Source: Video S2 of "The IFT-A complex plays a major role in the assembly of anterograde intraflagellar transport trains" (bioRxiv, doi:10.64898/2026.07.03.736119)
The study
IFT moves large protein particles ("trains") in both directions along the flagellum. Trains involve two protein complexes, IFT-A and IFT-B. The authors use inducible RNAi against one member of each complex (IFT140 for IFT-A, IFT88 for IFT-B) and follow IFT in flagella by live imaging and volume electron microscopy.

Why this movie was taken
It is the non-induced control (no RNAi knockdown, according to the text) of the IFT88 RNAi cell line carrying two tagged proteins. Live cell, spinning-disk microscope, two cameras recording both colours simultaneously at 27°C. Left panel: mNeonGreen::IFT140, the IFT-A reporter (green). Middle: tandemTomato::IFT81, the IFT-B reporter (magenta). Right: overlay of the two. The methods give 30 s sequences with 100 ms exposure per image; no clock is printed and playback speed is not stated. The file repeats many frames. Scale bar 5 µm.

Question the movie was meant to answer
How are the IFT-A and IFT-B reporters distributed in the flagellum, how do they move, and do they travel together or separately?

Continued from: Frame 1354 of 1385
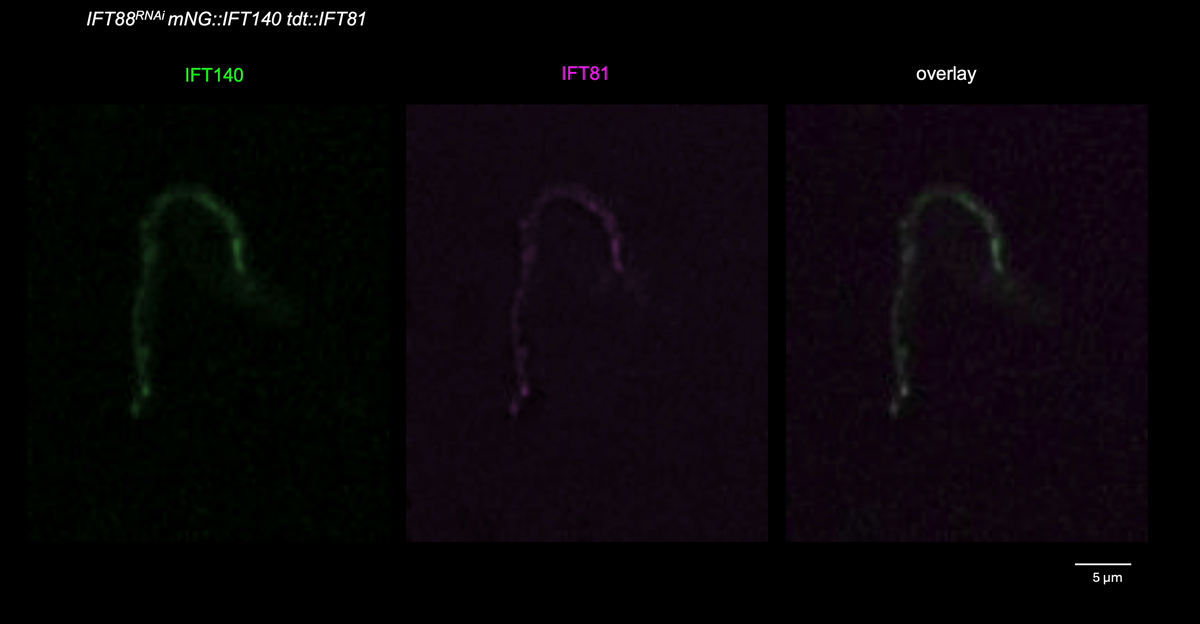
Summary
IFT trains carry flagellar components to the tip, driven by kinesin-2, and back, driven by dynein; the motors are known from other work. In this control cell, IFT140 (IFT-A) and IFT81 (IFT-B) occupy the whole visible flagellum, with a small spot at the presumed base, a bright bar 2 to 3 µm farther along and a smaller tip signal (frame 1). One outbound train can be followed almost from bar to tip in both reporters: just beyond the bar (105–155), over the arch after a short gap (190–250), to the distal bend (270–345), then along the straight half to the last 2 µm (358–520). It passes a parked bead about 5 µm from the terminal spot (448–490). A fainter bead runs back about 10 µm toward the base (695–765), slightly more than twice as fast. The base spot dims as material passes into the bar (385–450), and again late (1300–1345). Beads park and reform near 5, 3 and 1.5 µm from the terminal spot. The bar persists but falls to about half in IFT140 and a third in IFT81 by the end. Times are frame numbers; new images come about every six frames.

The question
The movie answers most of it. Distribution: both reporters run along the whole flagellum, with shared enrichment at the base, in the bar and at the tip. Movement: the outbound train advances about 0.06 µm per frame and the clearest return run 0.14. If each new image is one 100 ms exposure, these are about 3.7 and 8.4 µm/s, against 2.3–2.5 outward and 3.8–4.4 return reported for this species (PMC4003483). The flagellum measures about 33 µm by the printed scale, against about 22 typical (PMC4015504), so lengths and speeds may be overestimated; the ratio is safer. Together or separately: together. The moving signal of the two reporters agrees closely in place and time (correlation 0.89, near zero when one is shifted in time), in both directions, and no train carries only one. Overlap at this resolution could still hide neighbouring trains, and one cell gives few clear runs.

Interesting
1. The brightest IFT accumulation is a bar inside the proximal flagellum, fed at least once from the spot at the base (385–450). It could be stalled or queued trains; arrested trains are sometimes seen in this species (PMC11321045). IFT140 in the bar halves while the arch hardly changes, so bleaching alone does not explain the loss, though focus may contribute. Basal-body and transition-zone markers with z-stacks would test where the bar sits, and photobleaching it would test exchange.

2. Trains stop repeatedly near 5, 3 and 1.5 µm from the terminal spot and move on stepwise (490–625, 825–855), while another train passes on a line about 0.6 µm to the side (448–490). The lines may be trains near the two doublet sets, but the spacing is wide for one axoneme, and a twist could contribute. The passing is well supported, its meaning uncertain. Super-resolution live imaging would test it.

3. IFT81 dims more than IFT140 everywhere, including the arch. Faster bleaching of tandemTomato is likeliest; a real change in the IFT-A/IFT-B ratio is possible but unlikely. Swapping the fluorophores and comparing unexposed cells would test it.

